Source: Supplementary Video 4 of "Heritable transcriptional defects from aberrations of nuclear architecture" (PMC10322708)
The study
The authors induce chromosome mis-segregation in cultured human cells so that some form micronuclei (small extra nuclei outside the primary nucleus). They use live imaging, single-cell RNA sequencing and fixed-cell staining to ask what becomes of those chromosomes, their transcription and their DNA damage.

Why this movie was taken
To track micronuclear chromosomes live with a DNA damage marker. Cells are human RPE-1 (retinal pigment epithelium), treated with TP53 siRNA, blocked in nocodazole and released by mitotic shake-off; imaging began 16-19 h later. Four panels: merged colour (top left), GFP-H2B (top right; chromatin), RFP-NLS (bottom left; nuclear import marker, used to judge whether a nuclear envelope is intact), SNAP-MDC1 (bottom right; a protein that binds γH2AX at DNA damage, labelled with a JF646 dye). Single-channel panels are inverted: darker means more signal. Drawn ellipses presumably mark the followed cells. Spinning-disk confocal, 40x, every 6 min; printed clock runs from 0 to 636 min. Scale bar 10 µm.

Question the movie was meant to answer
When and where does MDC1 signal appear in relation to a micronucleus and its chromosome, and how does it change over time?

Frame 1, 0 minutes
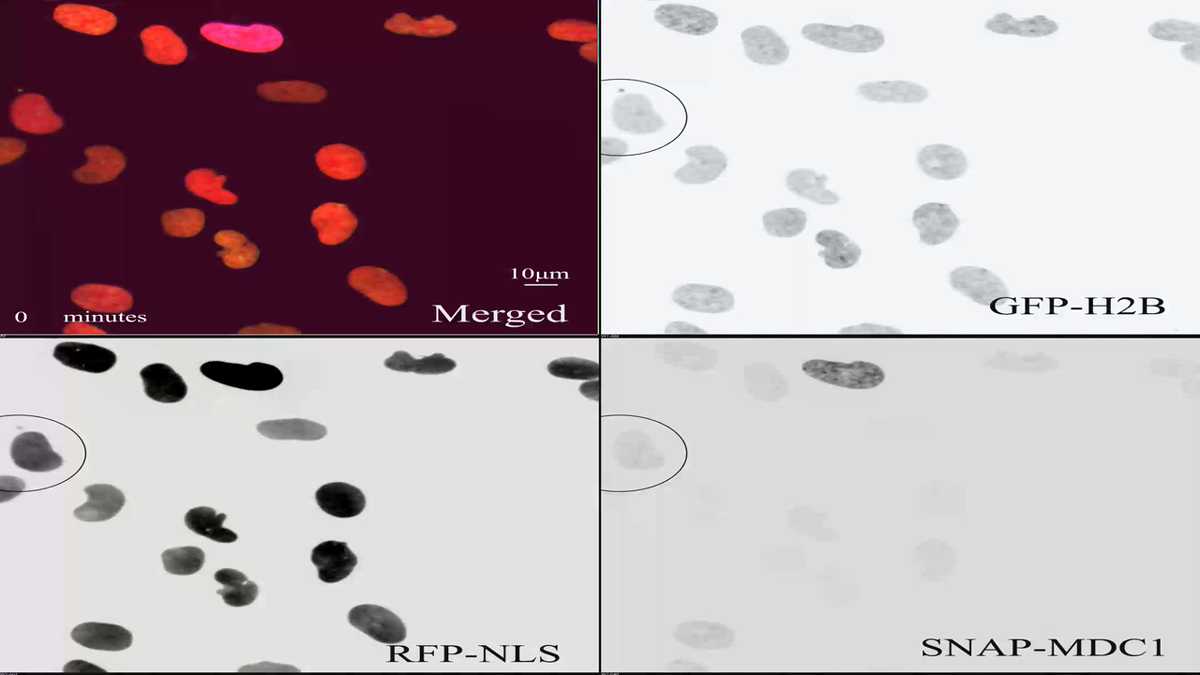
These RPE-1 cells are in interphase, after a mitosis disturbed by nocodazole. A chromosome that lags outside the main mass at mitotic exit can build its own envelope and become a micronucleus. In other work such envelopes are often poor in pores and lamin B1, so they import weakly, rupture easily and leave their DNA prone to damage. TP53 knockdown lets cells keep cycling despite the errors. H2B follows the chromosome, RFP-NLS reports whether its compartment imports and holds nuclear protein, and MDC1 should gather where γH2AX marks breaks. The experiment asks when that happens, and whether it persists if the chromosome goes through another division.

For now, the circled cell has one primary nucleus and a tiny separate H2B body beside it, more chromatin-dense than the nucleus. RFP-NLS fills the primary nucleus but is only faint in the small body, which suggests poor import or a leaky envelope, although its small volume would also weaken the signal. MDC1 is faint and diffuse in the primary nucleus, with no distinct focus on the micronucleus, so strong damage signalling is not evident there. Several neighbours have lobed nuclei, probably from faulty mitotic exit. One neighbour has very strong, granular MDC1 and strong RFP-NLS, probably reflecting high expression rather than exceptional damage.

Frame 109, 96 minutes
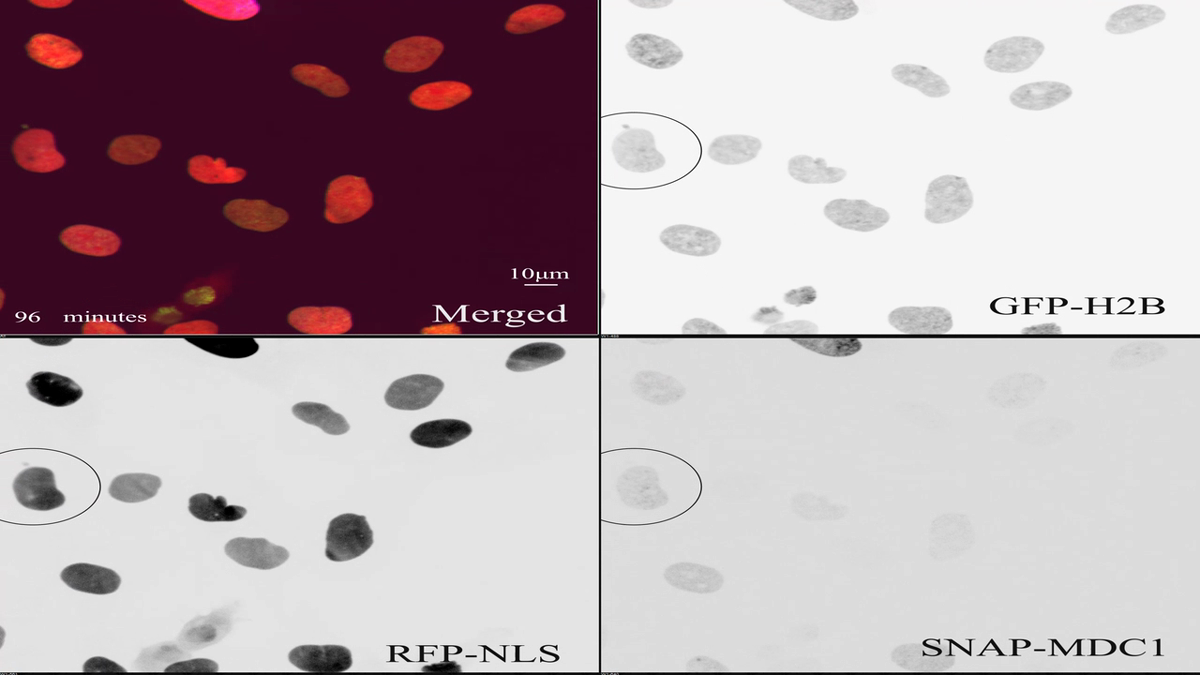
The circled cell stays in interphase, and its micronucleus persists beside the primary nucleus as a compact H2B body. RFP-NLS there remains faint without an abrupt loss, so weak import or an older leak fits better than a rupture during this interval. MDC1 still forms no clear focus on it. The primary nucleus looks slightly grainier for MDC1, too little to call new damage.

Meanwhile, a neighbour with a lobed nucleus divides, and not cleanly. Its chromatin condenses by about 60 minutes while RFP-NLS is still nuclear. By 72 minutes RFP-NLS has spread through the cell, because the envelope has broken down, and by 78 the H2B forms a plate. At 84 minutes a thin H2B strand still joins the two separating masses, so some chromatin is being stretched between the poles, probably by a faulty attachment or an unresolved link between chromatids. By 90 minutes only a short stub projects from one mass. By 96 minutes RFP-NLS, though still largely cytoplasmic, is starting to concentrate on the chromatin, probably as new envelopes resume import. This shows that the reporter responds to envelope loss, and that an abnormal nucleus does not stop cycling here, probably helped by TP53 depletion.

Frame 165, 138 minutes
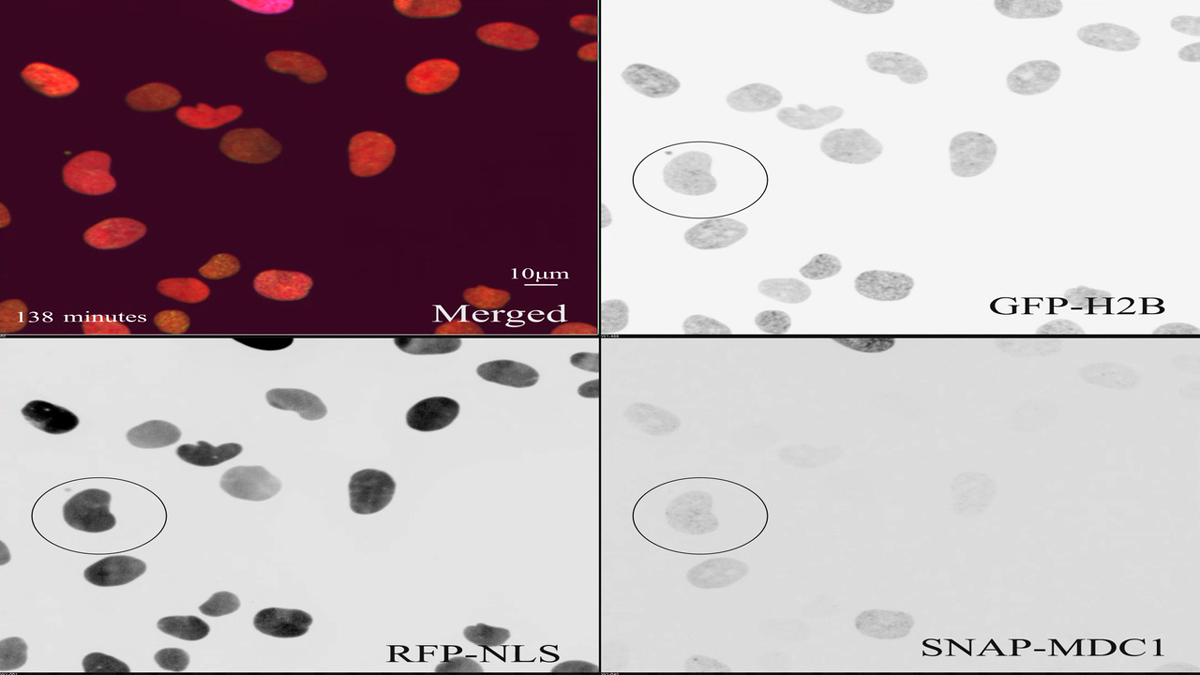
The dividing neighbour completes mitotic exit and rebuilds two import-competent nuclei. By 102 minutes RFP-NLS has concentrated on both chromatin masses, with only a cytoplasmic haze left. By 108 minutes that haze is essentially gone, so the new envelopes have sealed well enough to import and hold the reporter. Over the next half hour the daughter nuclei become smoother and rounder but stay small and H2B-dense, as expected while chromatin decondenses and imported protein swells the nucleus. Neither shows a clear MDC1 focus, though MDC1 signal is weak in these cells.

The circled cell stays in interphase with its micronucleus intact as a compact H2B body, just off the primary nucleus. RFP-NLS there is still faint but detectable. Because the daughters refill within about 12 minutes, the micronucleus's steady faintness is unlikely to be a brief delay after mitosis; a lasting import or retention defect is more likely, though its small volume still confounds this. MDC1 remains finely granular in the primary nucleus. The micronucleus now carries a barely detectable, even MDC1 signal, roughly a sixth of the primary level and without a focus. This is probably a small imported pool, so damage signalling there is still not evident.

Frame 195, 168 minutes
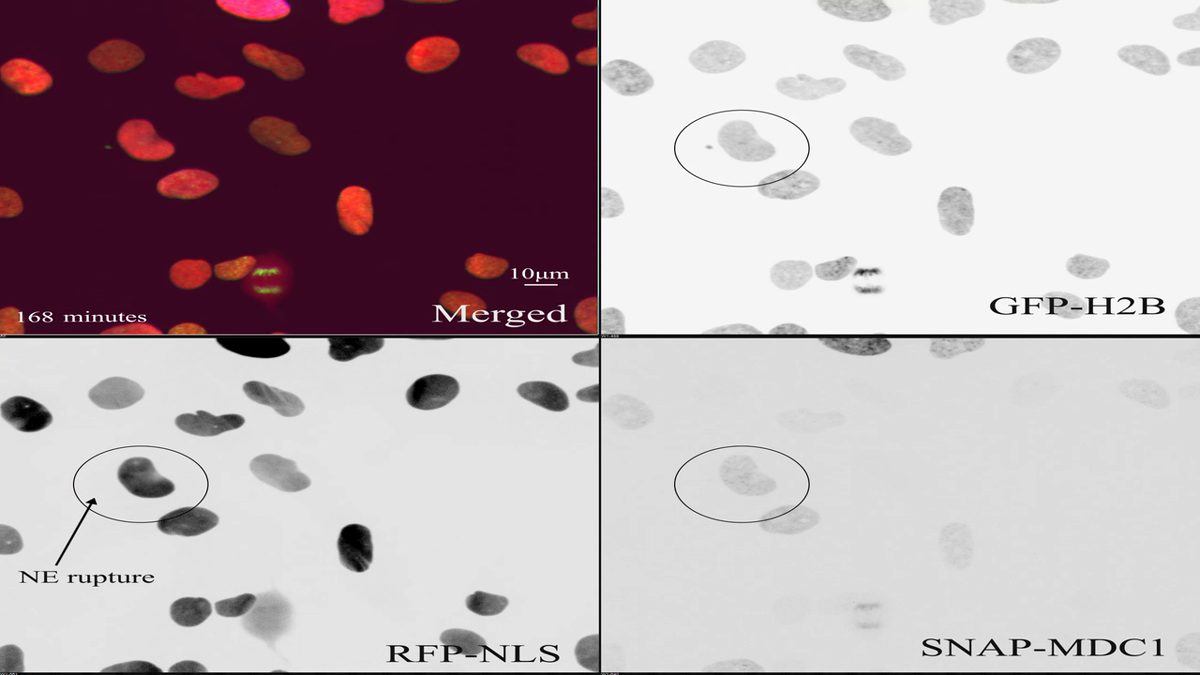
The micronucleus in the circled cell now abruptly loses its envelope barrier. Its RFP-NLS, faint but steady through 162 minutes, is indistinguishable from background at 168, so the envelope failed within a single 6-minute interval; the authors' rupture arrow is already up from 156. The weak, even MDC1 on the micronucleus drops to a trace at most in the same step, as expected if it loses its soluble nuclear pool. Its H2B body persists and the primary nucleus keeps its RFP-NLS, so the failure is local and the cell is not entering mitosis. The envelope had thus been holding some reporter until now, which argues against an older leak, and small volume probably explains part of the faintness. In other work rupture exposes the DNA to cytoplasm and depletes repair and replication factors, but no MDC1 focus has formed here yet, so any damage signalling does not visibly accompany the loss at once.

A neighbour offers a contrast: it condenses its chromatin, disperses RFP-NLS by 156 minutes, aligns at 162 and reaches anaphase at 168. MDC1 lines both separating masses evenly, probably reflecting general binding to compacted chromatin rather than breaks.

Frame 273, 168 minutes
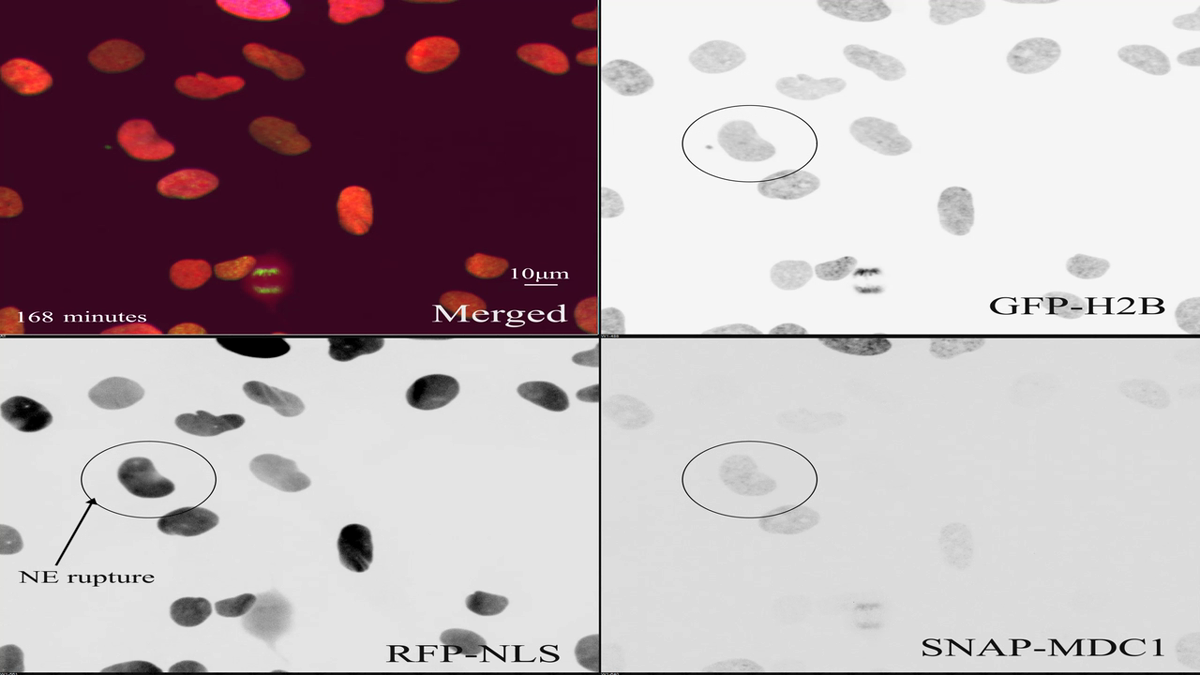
The system has not moved on. The clock still reads 168 minutes and the dividing neighbour is held at the same point in anaphase, a stage that lasts only minutes, so the movie is paused here to mark the rupture and no biological time has passed. The lack of an MDC1 focus throughout the pause therefore says nothing about how slowly damage signalling follows envelope loss.

The held time point does confirm the state just after rupture: the micronucleus keeps its compact H2B body but has no detectable RFP-NLS, while the primary nucleus of the same cell retains the reporter. Its chromosome is thus probably open to cytoplasm, with MDC1 visible only as the faint, diffuse signal in the primary nucleus. Whether MDC1 later gathers on the exposed chromatin, in interphase or only once the cell enters mitosis, remains open.

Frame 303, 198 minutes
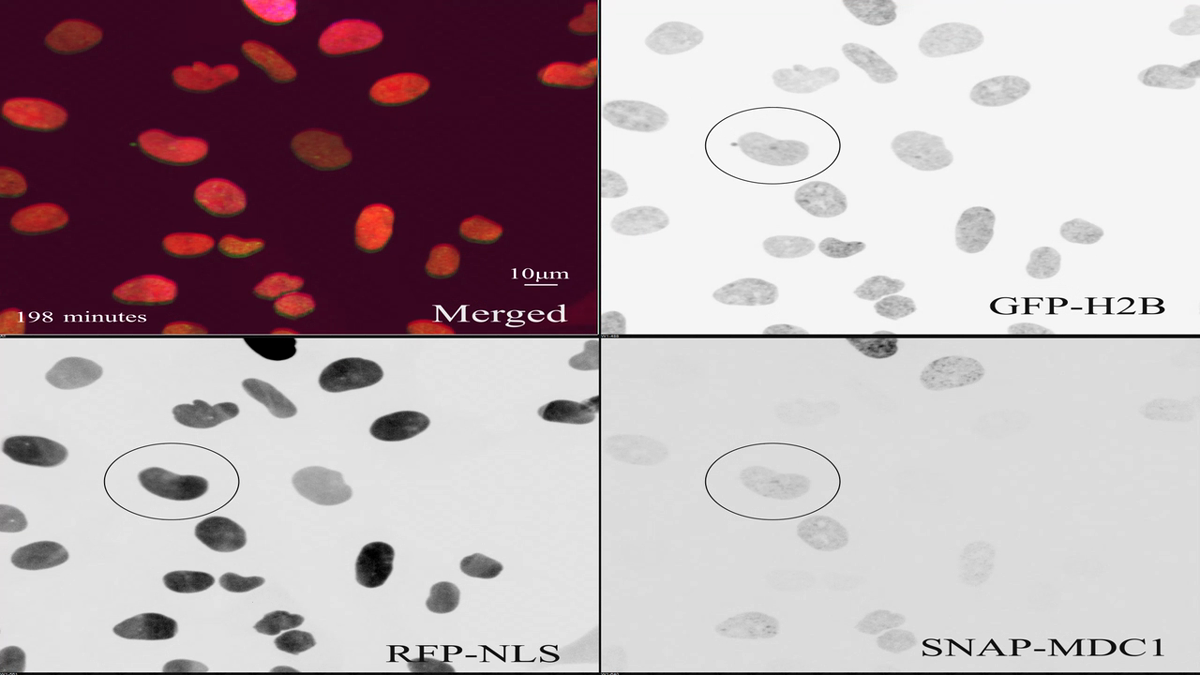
The ruptured micronucleus does not recover its barrier. It persists as a compact H2B body beside the primary nucleus, yet no RFP-NLS returns to it through 198 minutes, while the primary nucleus of the same cell stays filled. In other work, ruptured primary nuclei are often resealed by ESCRT-III, whereas micronuclei usually are not, and this body fits that pattern. About half an hour after the rupture, MDC1 still forms no clear focus on it, so envelope loss has not been followed by detectable damage signalling in interphase. Low MDC1 access or weak signal in so small a body could also hide it.

The anaphase neighbour shows what normal envelope rebuilding looks like. Its chromatin masses move apart by 174 minutes, begin to import RFP-NLS by 180, and are clearly filled by 186, with the cytoplasmic haze cleared by 198. The even MDC1 on its compact anaphase chromatin weakens as that chromatin decondenses, which supports general chromatin binding rather than breaks.

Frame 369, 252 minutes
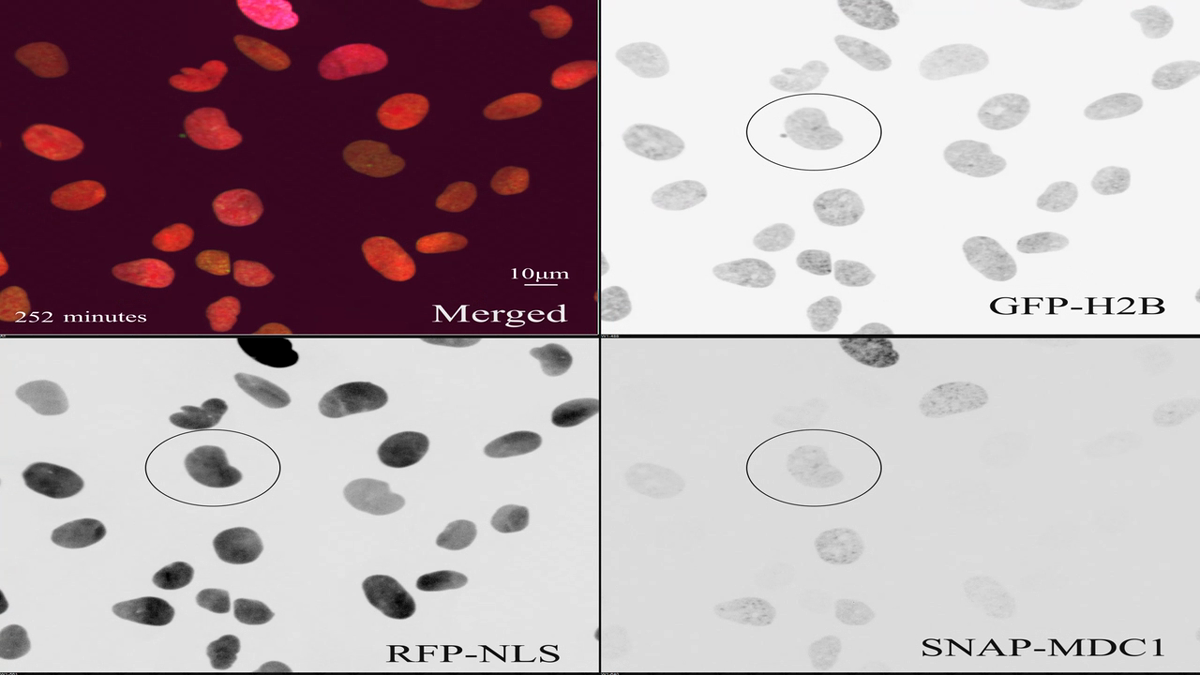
A neighbour's primary nucleus ruptures and then recovers, giving a direct comparison with the micronucleus. At 204 minutes this nucleus holds its RFP-NLS; by 216 the reporter has dropped to roughly half inside it and spread through the cytoplasm. Its H2B keeps an interphase texture without condensing, so this is a breach of the envelope rather than mitotic entry. By 222 minutes the nucleus is refilling, and by 234 the haze is essentially gone, so the hole was closed and import recaptured the reporter, probably after ESCRT-III-mediated repair. Its MDC1 stays nuclear throughout, with no haze outside, so this large, probably chromatin-bound protein is not emptied by a brief breach. Its puncta were present beforehand and show no clear lasting increase.

The circled cell's micronucleus, by contrast, persists as a compact H2B body without regaining RFP-NLS, about 85 minutes after its rupture. Failed resealing, or too little import even if resealed, would explain this. MDC1 still forms no distinct focus there, and the cell remains in interphase, so prolonged envelope loss alone has not produced detectable damage signalling.

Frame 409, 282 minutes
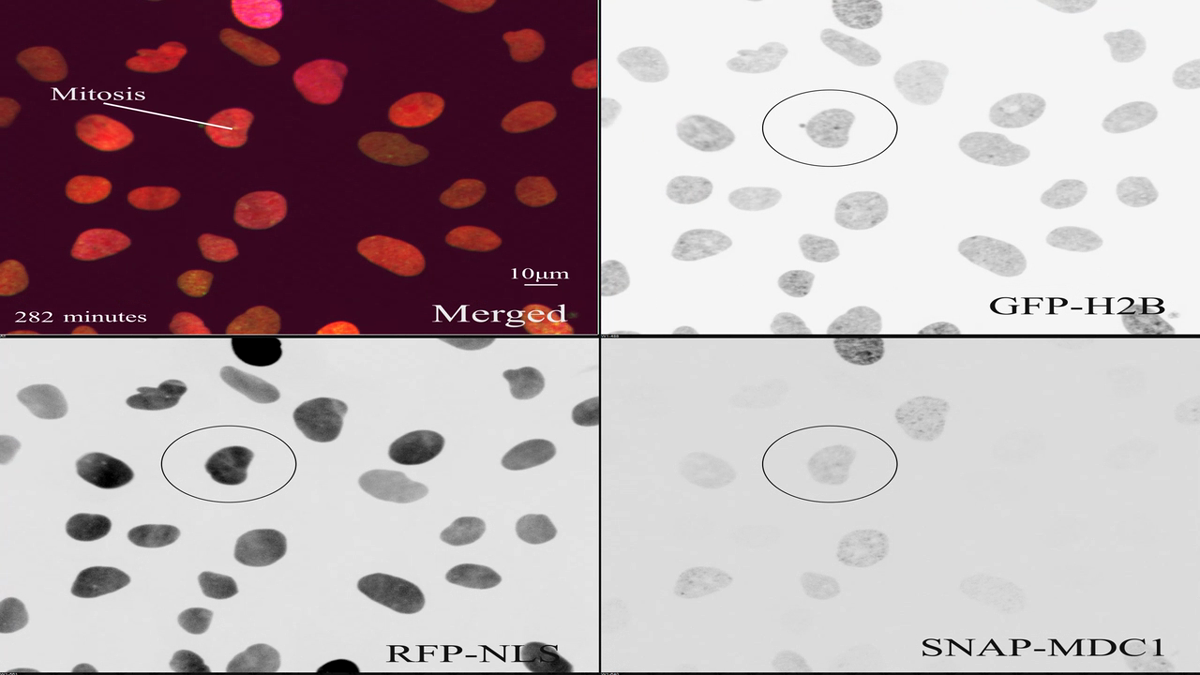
The circled cell is now preparing to divide, carrying its ruptured micronucleus with it. Between 252 and 282 minutes its primary nucleus contracts and changes shape, most clearly from 276, and RFP-NLS becomes denser inside it. H2B looks somewhat coarser, consistent with early chromosome condensation. The authors mark mitosis here, but RFP-NLS is still held in the nucleus, so the primary envelope has not broken down and the cell is probably in prophase, when CDK1 activity rises and the cell starts to round up.

The micronucleus remains a compact H2B body, now close against the nucleus, with no RFP-NLS about two hours after its loss began. MDC1 still forms no distinct focus on it, so this chromosome reaches mitotic entry without visible damage signalling. Once the primary envelope opens, the nuclear pool of MDC1 will be free to reach the micronuclear chromatin, which will test whether limited access had been hiding γH2AX there.

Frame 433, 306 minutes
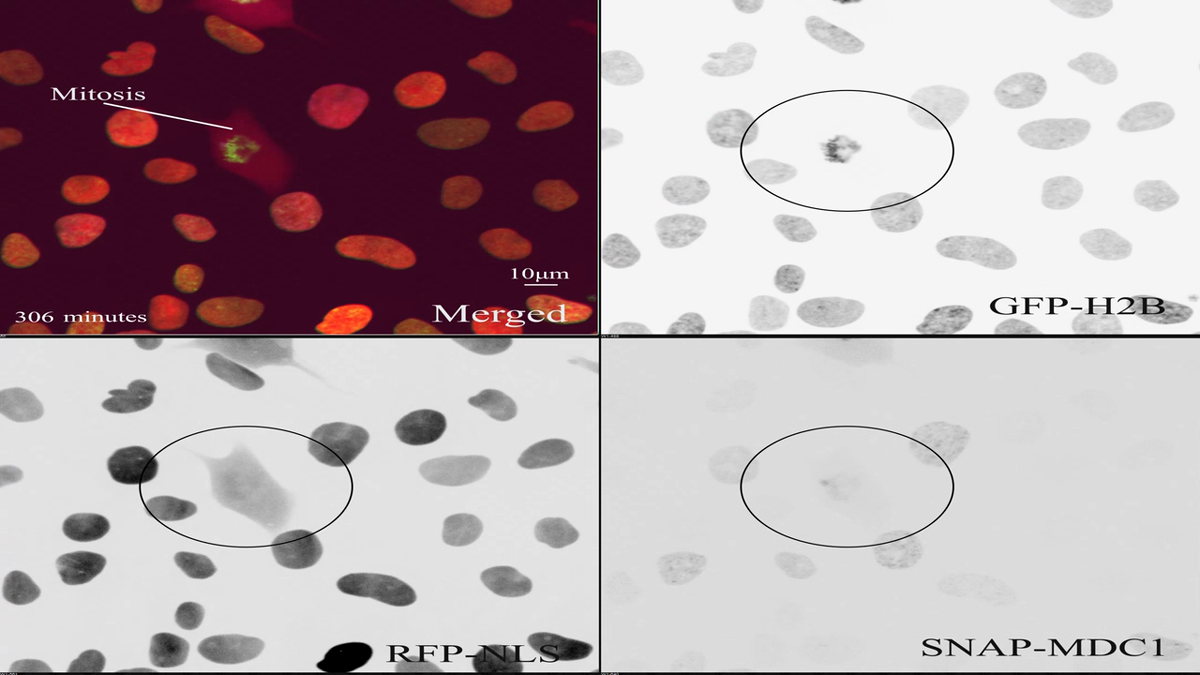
The circled cell opens its primary envelope and, as it reaches prometaphase, forms its first distinct MDC1 focus where the micronuclear chromosome probably lies. RFP-NLS is still nuclear at 294 minutes but has flooded the cytoplasm by 300, with some remaining around the chromatin. At that point the micronucleus is still visible as a small H2B bud against the nucleus, and MDC1 outlines the nucleus without marking the bud. By 306 the chromosomes are tightly condensed and most MDC1 has dispersed, yet a small spot, about three times the level on the other chromosomes, stands out at the edge of the mass on the side where the bud sat. The H2B bud is no longer separate, so this identity rests on position.

The signal appears within one frame of envelope breakdown, just over two hours after rupture. This fits MDC1 finally reaching γH2AX that was already there while MDC1 was held in the primary nucleus. New breaks arising at mitotic entry would look the same. The focus differs from the even coating on the earlier anaphase neighbour, favouring local damage.

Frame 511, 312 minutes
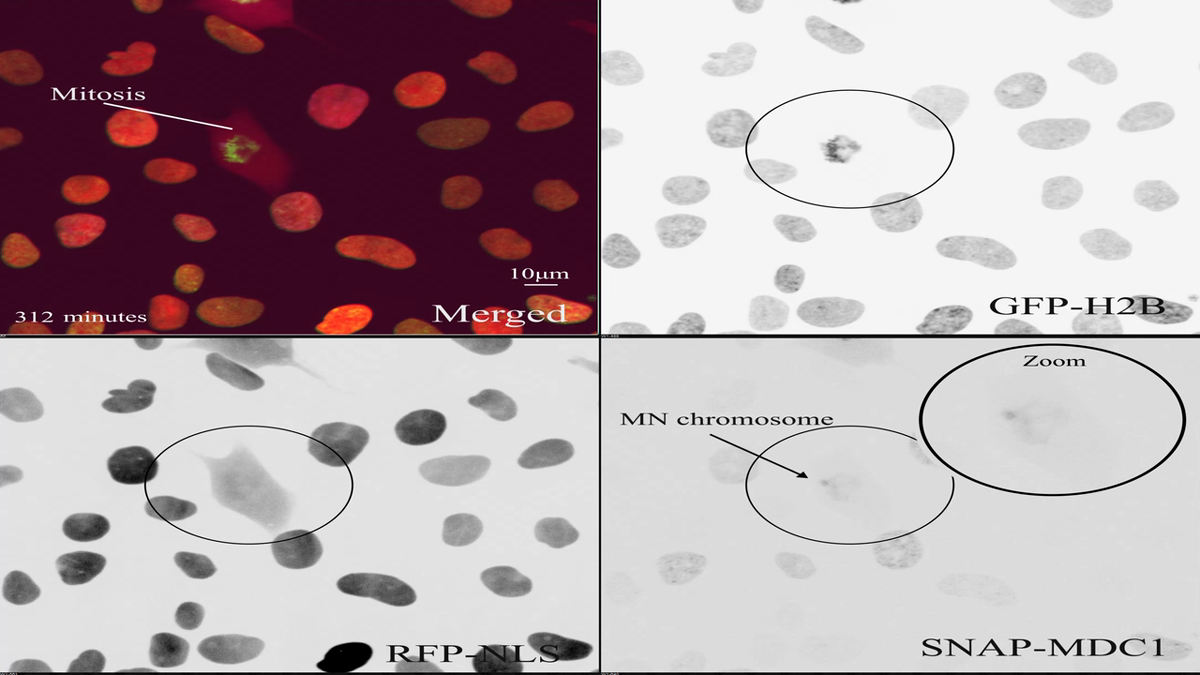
The system has not moved on: the cell is held at 306 minutes, in prometaphase, with its chromosomes condensed but not aligned in a plate and RFP-NLS spread through the cytoplasm. The clock turns to 312 just before the picture changes, so no new biological time has been shown and the persistence of the MDC1 focus is still untested.

The authors label the focus as the micronuclear chromosome, which supports the identity I had inferred from position. Their enlargement shows MDC1 concentrated in one spot at the edge of the chromosome mass, with only a faint trace along the other chromosomes. The faint trace probably reflects general binding to mitotic chromatin, while the spot suggests γH2AX concentrated on the chromosome from the ruptured micronucleus. The pause cannot separate older damage newly reached by MDC1 from breaks made at mitotic entry. Whether the mark survives segregation and enters a daughter nucleus remains open.

